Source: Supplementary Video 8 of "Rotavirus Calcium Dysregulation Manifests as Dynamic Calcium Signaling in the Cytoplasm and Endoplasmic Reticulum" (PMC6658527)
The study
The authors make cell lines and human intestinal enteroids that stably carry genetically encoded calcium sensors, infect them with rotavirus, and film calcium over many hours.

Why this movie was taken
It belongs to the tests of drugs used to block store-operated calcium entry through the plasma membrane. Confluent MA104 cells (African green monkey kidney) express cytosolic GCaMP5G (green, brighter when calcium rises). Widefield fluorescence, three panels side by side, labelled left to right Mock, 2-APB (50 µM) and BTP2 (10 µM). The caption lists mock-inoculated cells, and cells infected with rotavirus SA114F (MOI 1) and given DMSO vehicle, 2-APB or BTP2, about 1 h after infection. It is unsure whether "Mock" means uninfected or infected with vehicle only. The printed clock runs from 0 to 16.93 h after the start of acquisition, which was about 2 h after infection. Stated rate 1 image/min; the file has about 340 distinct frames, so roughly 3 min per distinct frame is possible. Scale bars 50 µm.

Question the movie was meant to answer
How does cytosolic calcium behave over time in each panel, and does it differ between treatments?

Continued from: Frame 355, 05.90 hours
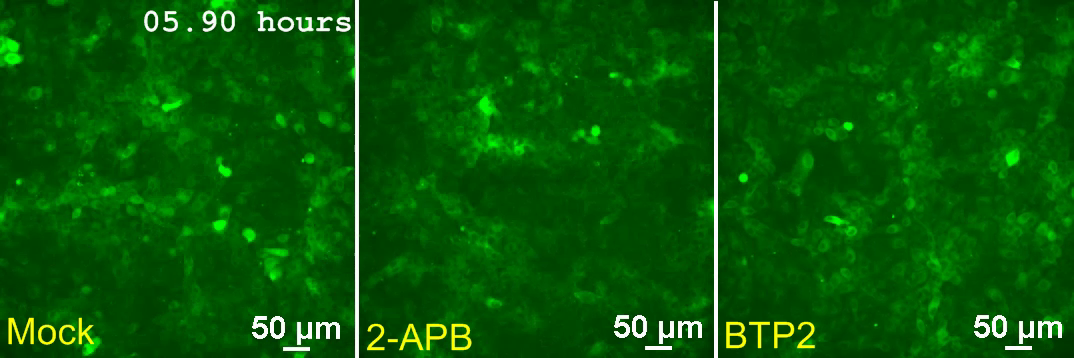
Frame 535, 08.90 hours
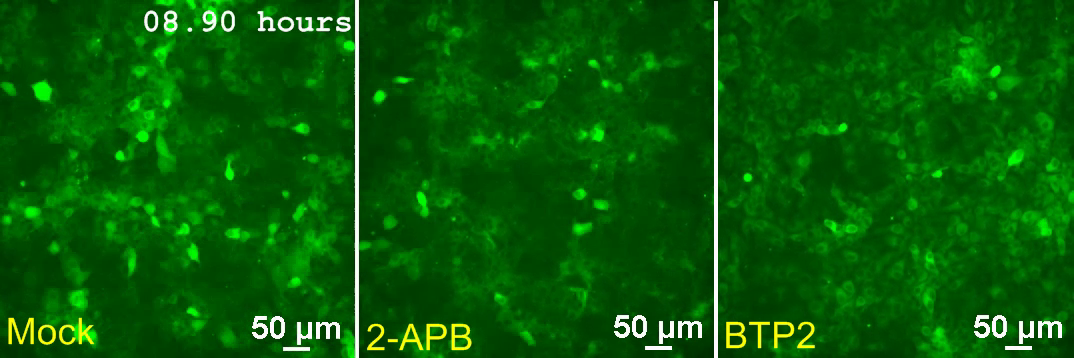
The Mock sheet now signals from several places in every sampled image, and some cells no longer return to rest. About 11 h after infection, two groups, one in the lower middle and one near the lower right edge, fire at 8.67 h and again at 8.83 h. A central group fires at 8.77 and 8.87 h, so clearance and store refilling still work in many responders. A chain of compact cells stays bright throughout 8.67-8.90 h. A persistent ER leak with continued entry, as NSP4 would cause, could hold calcium high there, but cell damage or concentrated sensor could look similar. The teardrop-shaped cell with a thin process is a warning: it has been just as bright since the first image, before much NSP4 could be made, so steady brightness alone is not evidence of infection.

2-APB cells make waves at more than half the Mock rate between 6 and 8 h, then begin to slow. BTP2 cells are no longer silent. One cell near the field edge pulses from 6.5 h on a rising baseline and is mostly high by about 7.5 h. At 7.43 and 7.63 h a few adjoining cells fire with it, about 70 µm across, and recover by the next image. Release and short-range recruitment therefore still occur under BTP2, but no wide wave follows.

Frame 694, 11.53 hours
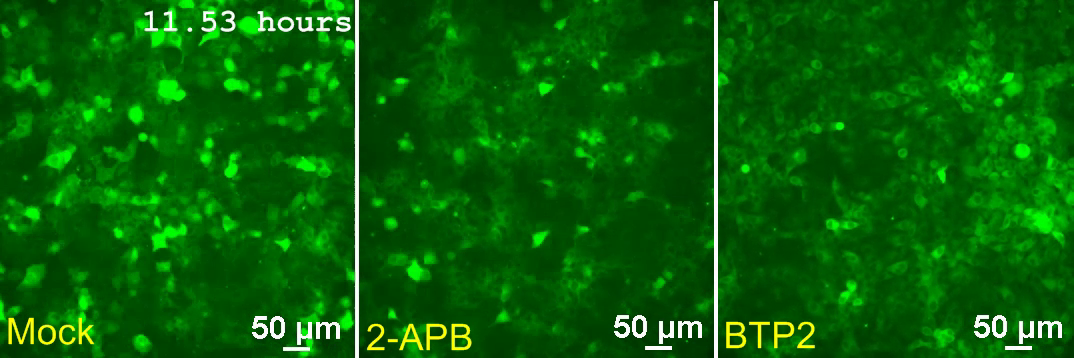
The Mock sheet has moved further, from discrete waves on a quiet background to signalling layered over many cells that stay high. About 13.5 h after infection, its compact clusters remain bright through 11.30-11.53 h, as expected if accumulating NSP4 leaks ER calcium and entry persists, though sensor build-up or damage could contribute. Other cells still clear quickly: a strong group about 120 µm across in the lower middle rises at 11.43 h and has largely subsided by 11.47 h, when a partial ring and a lower-left group are active; both fade by 11.53 h. Wave activity is near its highest.

The 2-APB sheet has diverged: its waves, nearly as frequent as in Mock a few hours earlier, have dropped to a handful per hour, leaving mostly single-cell pulses, and far fewer cells stay high. The drug may be depleting stores by slowing refilling, or infected source cells may have been lost.

BTP2 cells still show no wide wave, but the edge cell that began pulsing at 6.5 h keeps fluctuating until about 10.8 h and then stays high. From 10.8 to 11.2 h a cell next to it pulses several times with it, settles, then brightens slowly. That side of the sheet grows steadily brighter, consistent with slow calcium or sensor accumulation. This escalation makes an uninfected Mock unlikely.

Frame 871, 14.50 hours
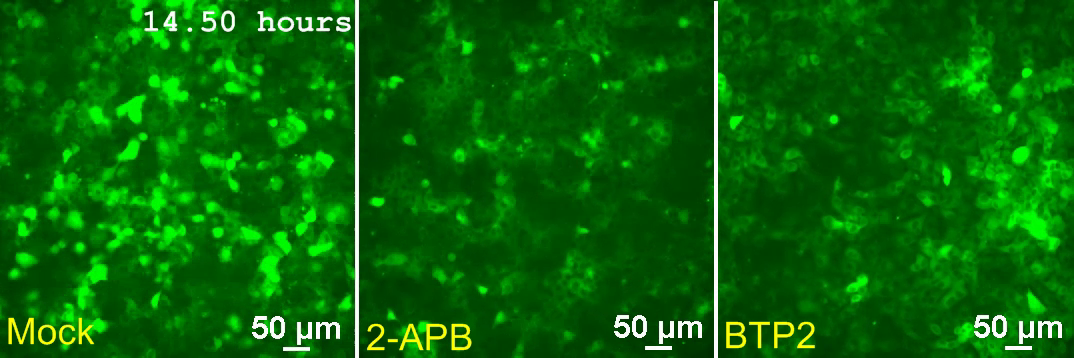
About 16.5 h after infection, the Mock sheet divides more clearly into two cell states. Many more compact cells, including a central network, stay high in every sample from 14.27 to 14.50 h; lastingly bright area has grown from about 5 to 12% of the sheet since 11 h, as expected if NSP4 leak and continued entry outrun the pumps; rounding and sensor build-up probably add to their brightness. Broader, flatter cells between them still pulse and recover. One angular cell or pair is high at 14.27, 14.37 and 14.43 h but dim in between, so it refills and refires within minutes. Waves have fallen to about half their peak rate, and activity comes mostly as small, irregular groups, perhaps because persistently high cells cannot relay a wave.

2-APB cells still pulse singly or in pairs, with few staying high, so dampening persists. BTP2 cells hold a strengthened, steady signal on one side, and many pulse alone. One angular edge cell has fired about 18 times since 12.2 h, most recently at 14.23, 14.37 and 14.50 h, roughly every eight minutes, so its stores refill despite the drug. Cells near it and on the opposite side also pulse. BTP2 therefore seems to limit the spread of signals more than a cell's ability to release calcium repeatedly.

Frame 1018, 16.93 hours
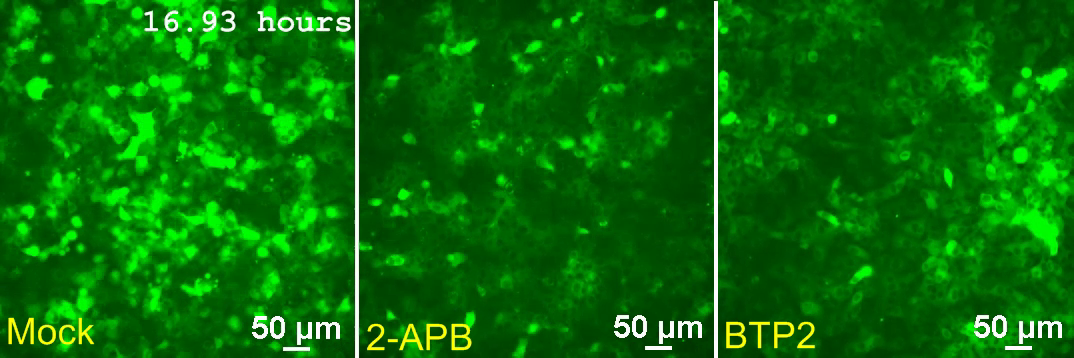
About 19 h after infection, most of the Mock sheet's bright cells hold their signal through 16.70-16.93 h, consistent with NSP4 leak and entry outrunning the pumps; they now cover about a fifth of the sheet. Saturated signal could hide pulses within them. Flatter cells between them still fire and recover: one near the central network peaks at 16.73 h and dims by 16.77 h, several more rise at 16.87 h, and one rises at 16.93 h beside the persistently bright elongated cell. A bright cell or cluster in an area dim at 14.50 h has a beaded margin, probably blebbing from injury, so some steady brightness may reflect dying cells.

2-APB cells still pulse singly or in small groups, and only about 3% of their sheet stays bright. BTP2 cells pulse more often than before: the angular edge cell fires again at 16.73 and 16.77 h, and others fire alone at 16.80 and 16.87 h. Only once, at 15.33 h, does a small group of adjoining BTP2 cells about 110 µm long rise together. Yet about 10% of this sheet stays bright, more than under 2-APB. So BTP2 goes with the strongest loss of waves and 2-APB with the weakest sustained rise. Store-operated entry could support both, but infection levels were not measured here.

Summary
MA104 cells keep cytosolic calcium low by pumping it into the ER and out of the cell, and GCaMP5G reports failures of that balance. At first (0-0.3 h) all three sheets mostly rest, with isolated, quickly cleared pulses in Mock and 2-APB. Mock cells fire a first small edge-cut group at 0.70 h and clear waves from 0.97 h. The border of one wave advances about 30 µm between 1.40 and 1.43 h, and rings at 1.53, 3.20 and 4.33 h show centres clearing behind a moving front, as expected of a diffusing messenger such as ADP that triggers ER release. The same cells can re-fire within six to eight minutes. Signalling is almost continuous by 5.67-5.90 h and waves are most frequent at about 10-12 h; from 8.67 h a growing set of compact cells stays high, and waves then wane. Accumulating NSP4, leaking ER calcium while entry continues, would explain this, although sensor build-up and injury could add brightness. 2-APB cells make waves from 1.30 h, as large as those in Mock and more than half as frequent between 6 and 8 h, but these fade after about 8 h and few cells end persistently high. BTP2 cells are quiet until about 6.5 h, then pulse singly or in groups of a few cells, never in a wide wave.

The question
The movie answers this in good part. In Mock, calcium goes from isolated pulses to recurring waves, then to dense activity with lastingly bright cells over about 23% of the sheet. 2-APB cells keep waves of up to about 300 µm for hours (1.57, 4.50, 5.73 h), lose most of them after 8 h, and end with about 3% lastingly bright. BTP2 cells pulse late and locally, with one group above 100 µm (15.33 h), but about 10% of their sheet, mainly on one side, ends bright. So the treatments differ in kind: BTP2 goes with the strongest loss of waves, 2-APB with the weakest sustained rise. Mock is most likely infected with vehicle only: in two other movies of this study, mock-inoculated cells stay dim for 11-16 h, with only occasional single cells or small groups and no escalation. With one field per condition and no measure of infection, drug effect is not proven.

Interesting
1. A BTP2 cell pulses from 6.5 h on a rising baseline, stays mostly high from about 7.5 h and steadily so from about 10.8 h; a few neighbours within about 70 µm fire with it at 7.43, 7.63 and 10.8-11.2 h. Another BTP2 cell fires about every eight minutes from 12.2 h. Release and refilling therefore survive, while wide spread does not. In other work, infected cells lacking IP3 receptors still spike but make no waves (PMC10790754), so BTP2 might act on the wave pathway as well as on refilling. This is tentative; test with added ADP under BTP2, NSP4 staining and a calcium re-addition assay of the block.

2. Mock waves return to the same cells: the 3.20 h patch re-fires at 3.30 h and the 3.53 h patch at 3.67 h, with almost complete overlap and rest in between. A fixed source probably releases repeated pulses of messenger. Many waves stop at 120-200 µm, though some exceed 300 µm (2.53 h). I am confident of the pattern, but not of ADP. Test with apyrase, P2Y1 blockers, gap-junction blockers and faster imaging.

3. Waves and sustained elevation come apart: 2-APB keeps early waves but has few lastingly bright cells, while BTP2 loses waves but keeps more. They may depend differently on entry, or infection may differ between fields. Steady brightness is also an imperfect measure, since one teardrop-shaped Mock cell is bright from the first image. Test with Orai1 knockout, infection counts and a ratiometric sensor.

